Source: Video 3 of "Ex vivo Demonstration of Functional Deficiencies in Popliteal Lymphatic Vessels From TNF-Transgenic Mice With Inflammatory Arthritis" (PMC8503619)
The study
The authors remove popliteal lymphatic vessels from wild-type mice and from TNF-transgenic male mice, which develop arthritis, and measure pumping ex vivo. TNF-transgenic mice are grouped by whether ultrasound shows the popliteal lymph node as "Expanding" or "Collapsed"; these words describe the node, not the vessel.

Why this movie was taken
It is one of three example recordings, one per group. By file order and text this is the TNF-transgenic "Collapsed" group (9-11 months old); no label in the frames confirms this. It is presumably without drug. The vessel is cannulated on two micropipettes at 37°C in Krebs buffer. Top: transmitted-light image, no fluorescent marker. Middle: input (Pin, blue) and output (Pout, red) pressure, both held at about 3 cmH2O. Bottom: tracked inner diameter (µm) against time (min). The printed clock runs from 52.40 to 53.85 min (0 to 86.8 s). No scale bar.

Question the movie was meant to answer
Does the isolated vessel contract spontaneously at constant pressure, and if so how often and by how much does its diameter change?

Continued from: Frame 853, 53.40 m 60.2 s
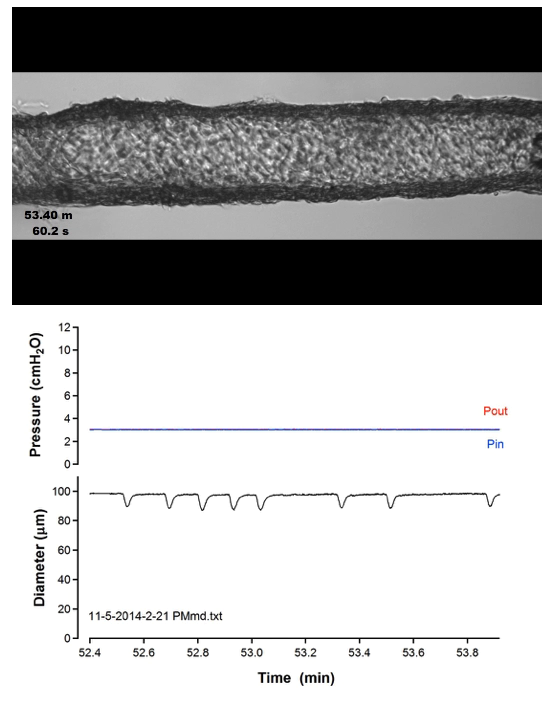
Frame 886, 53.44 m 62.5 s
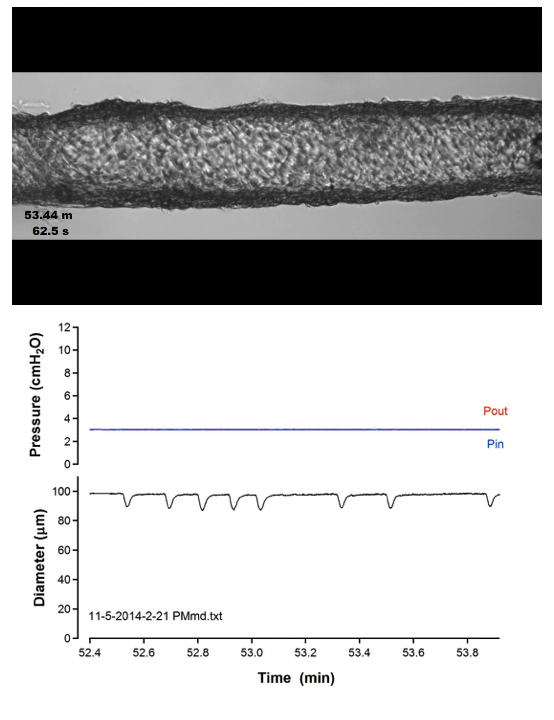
The lymphatic finishes its seventh beat and relaxes into diastole. The lumen narrows a little further after 60.2 s and is smallest at about 60.4–60.8 s. The lower wall eases outward from about 61.0 s; roughly half the narrowing is gone by 61.5 s and about four fifths by 62.5 s, with the wall still creeping out. The upper wall hardly changes, and the lumen never came close to closing.

Shortening took under a second, while release is unfinished nearly two seconds after the peak. This asymmetry again fits a brief calcium entry followed by slower calcium removal and myosin dephosphorylation, with steady pressure re-stretching the wall. The main phase of recovery is as prompt as after the earlier beats, so relaxation seems largely intact even where rhythm is irregular.

The peak puts the offset near 6.3 s. The pacemaker should now stay silent for about 22 s, its longest pause, until roughly 82.5–83 s; read directly, the trace instead predicts a beat near 67 s.

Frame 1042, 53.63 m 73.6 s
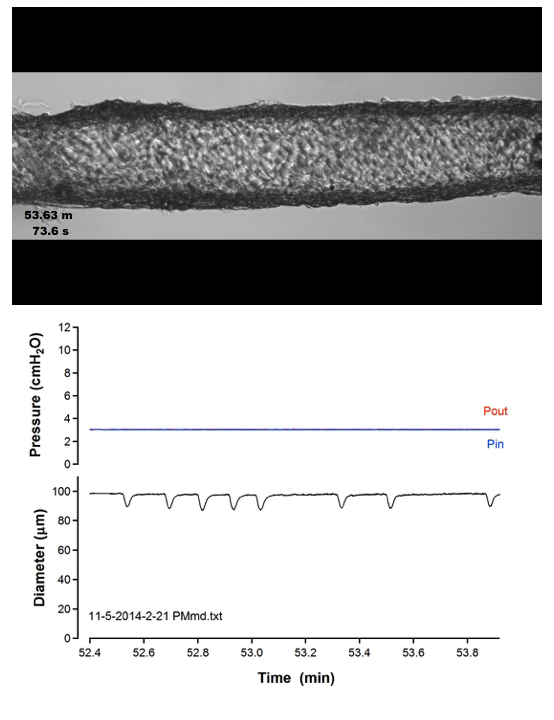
The lymphatic has settled into another long diastole. The last fifth of its relaxation tails off over about 62.5–65 s, and the lumen then widens almost imperceptibly to 73.6 s, with no local twitch or travelling constriction.

Read directly, the trace puts a minimum near 67 s, yet the vessel is equally wide at 66.0 and 68.0 s. Since earlier beats took 1.5–2 s or more to release, one peaking between those times should still show at 68.0 s, so the offset holds.

This silence, already about 13 s from the seventh peak, follows two well-spaced beats rather than a quick run. That weakens my earlier guess that rapid firing paused the pacemaker by emptying its calcium stores. More likely its drive toward threshold is variable or slowing, perhaps through weaker inward current or greater potassium conductance; neither is measured. Functionally, the segment does no active pumping during such gaps, so they add to shallow shortening in limiting output.

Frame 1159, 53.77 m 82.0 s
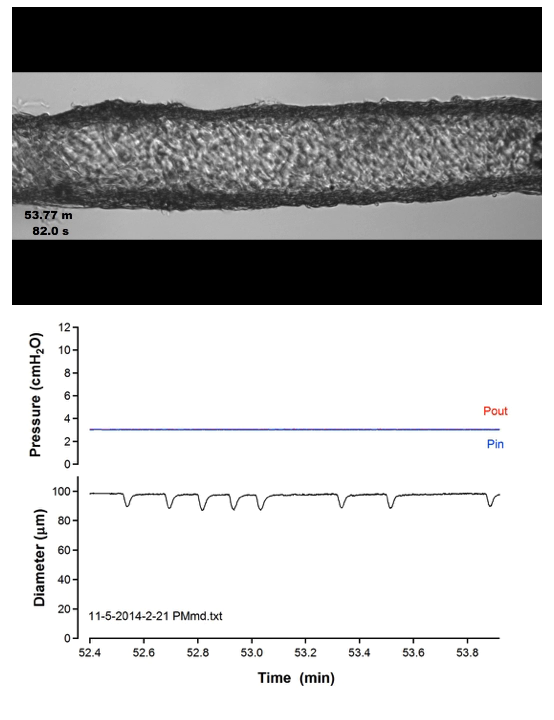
The lymphatic stays in diastole throughout, now nearly 22 s after its seventh beat and in the longest silence of the recording. The walls stay close to their resting positions from 73.6 to 82.0 s, with no local twitch, travelling constriction or convincing start of a beat.

Pressure is constant, so the wall is still held at the same filling pressure, yet the pacemaker does not bring the muscle to threshold. Stretch alone therefore does not set a steady rhythm here, probably because the depolarising drive is weak or variable; voltage is not measured.

The lumen widens very slightly during this pause, and the matching trace creeps up by less than 1 µm, back toward its starting width. The muscle may be losing a trace of tone left by earlier beats as residual calcium clears, though tracking or focus drift could look the same.

Both alignments predict quiet up to now. With the offset the eighth beat should peak near 82.5–83 s; read directly, not until about 89 s, after the movie ends.

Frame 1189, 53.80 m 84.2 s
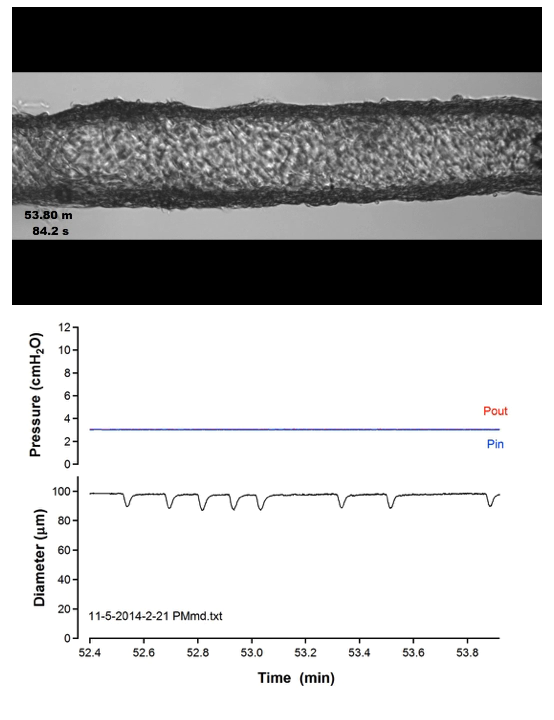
The lymphatic breaks its longest silence with an eighth spontaneous beat, on time, and is still relaxing at 84.2 s. The lower wall starts inward between 82.0 and 82.5 s, is narrowest around 82.7–83.0 s, then eases outward slowly, with about a fifth of the narrowing left. The upper wall shifts the same way, slightly more persistently than before, so the vessel also rocks sideways; the lumen stays wide open.

The beat follows the seventh by about 22 s at unchanged pressure, so the pacemaker had slowed rather than stopped. The direct trace is flat here, so all eight dips now have a matching beat, with an offset near 6–6.5 s.

The matching dip, to about 90 µm, is among the shallowest. Across the trace, beats after long pauses reach about 89–90 µm and the closely spaced ones 87–88 µm. Up to 1 µm of that gap arises because the closely spaced beats start from a narrower lumen; the stroke itself is larger by only 1–2 µm. Residual calcium could explain both, although eight beats are few and calcium is unmeasured. Even the best beat narrows the lumen only about 11%, so this vessel keeps its pacemaker but pumps weakly and irregularly.

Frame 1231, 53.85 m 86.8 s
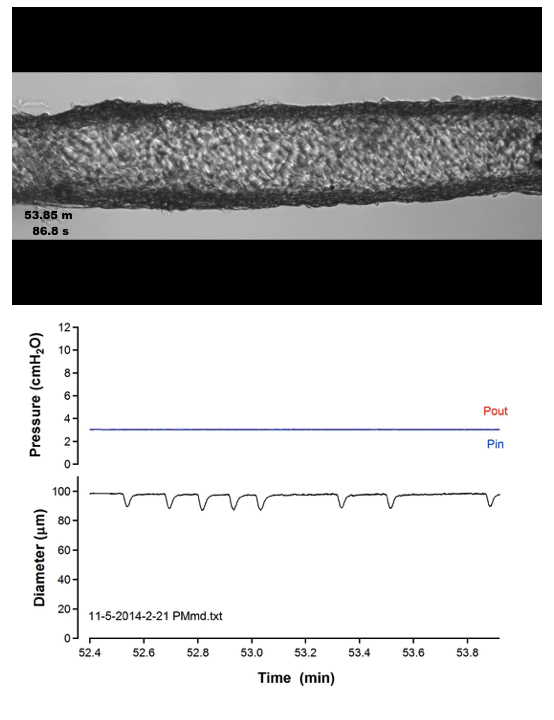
The lymphatic finishes relaxing from its eighth beat and ends the recording in diastole. The lower wall eases outward by the last fifth of its movement, mostly by about 85.2 s with a slow tail to about 86.4 s, and no new twitch follows by 86.8 s. The muscle has therefore probably cleared nearly all its calcium and released its crossbridges, letting the unchanged 3 cmH2O restore resting width. Near-full recovery again points to weak shortening, more than poor relaxation, as the limit on each stroke.

Over the whole recording the vessel beats eight times in 87 s, about 5.5 per minute, at intervals of roughly 6 to 22 s. Its diameter falls by 8–11 µm, so at constant length a round lumen would lose about 16–20% of its cross-section per beat, a partial squeeze. During the quickest run the resting diameter sagged by about 1 µm and recovered in the pauses, a small residual tone. Pacemaking and most of relaxation persist, but rhythm is irregular and shortening shallow. Blaming TNF-driven arthritis requires comparison with wild-type vessels, and separating weak muscle from a stiff wall needs calcium, force or passive-stiffness measurements.

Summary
This collecting lymphatic pumps through muscle in its own wall. In such vessels, pacemaker depolarisation triggers action potentials, calcium enters, and coupled muscle cells shorten together. Here the vessel beat eight times while both end pressures stayed near 3 cmH2O. Peaks came near 1, 11, 18, 25 and 31 s, a quickening run, then after a long pause near 49.5, 60.6 and 83 s. In each beat the wall drew in within about half to one second, recovered half its movement about a second after the peak, and took a slow tail of several seconds to finish. Nearly the whole visible length moved together, with no travelling constriction at this frame rate. Rapid calcium entry and slower removal would explain this, though calcium was not measured. The lumen never came close to closing. It almost regained its resting width between beats; in the quick run it sagged by about 1 µm and recovered during the pauses, a small residual tone. Shallow shortening, more than incomplete relaxation, therefore limits each stroke. The printed trace lags the video by about 6–7 s; with that shift, all eight dips match beats in view. Lymph movement was not shown.

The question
The movie answers clearly for this vessel: it contracts spontaneously at constant pressure. Eight beats in 87 s give about 5.5 per minute (about 5.1 from first peak to last), at intervals of 6 to 22 s. The trace gives the size: from about 98 µm to 87–90 µm, or 8–11%, a 16–20% loss of cross-section. Comparing 60.2 s, during contraction, with rest at 17.4 and 82.0 s shows the inward wall movement; 19.9 and 33.8 s show later relaxation. Without a scale bar, micrometre values rest on the trace. The two companion recordings, presumably wild-type and "Expanding" by file order, beat at similar rates (about 4.7 and 5.7 per minute) and pressure, but narrow from about 65 to 22 µm and 80 to 57 µm. The contrast is thus in squeeze rather than rate. Single vessels with unconfirmed group identity cannot establish an arthritis effect; later work summarises the study as showing intrinsic contractile defects, with an amplitude loss not fully reversed by blocking nitric oxide synthesis (PMC8900348), and reports reduced muscle coverage in these vessels (PMC9325893).

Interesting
1. Intervals shortened from about 9.5 to 6 s, then lengthened to 18, 11 and 22 s at unchanged pressure. The pacemaker drive may be unstable, or the signal may sometimes fail to reach this segment. The companion recordings also vary, from about 9 to 17 s and 7 to 16 s, so irregularity is not peculiar to this vessel. Membrane-voltage recording at several sites, with calcium imaging, could find its cause; longer recordings would show whether runs recur.

2. Closely spaced beats reached 87–88 µm, those after the longest pauses 89–90 µm, while resting width sagged about 1 µm in the run. Residual calcium may raise tone and strengthen the next twitch slightly. My confidence is low to moderate: eight beats, differences of 1–3 µm, and wall creep could explain the sag. Pacing at set intervals while imaging calcium and diameter would test it.

3. The outer edge of one wall moved far more than the opposite one in every beat. The presumed wild-type vessel draws in both walls almost equally, the presumed "Expanding" one mostly one wall. Muscle coverage or stiffness may be uneven around the tube, but bowing or sideways rocking of the mounted vessel would give the same picture, so confidence is low. Rotating the vessel or imaging in cross-section, then staining smooth-muscle actin and collagen, could decide.

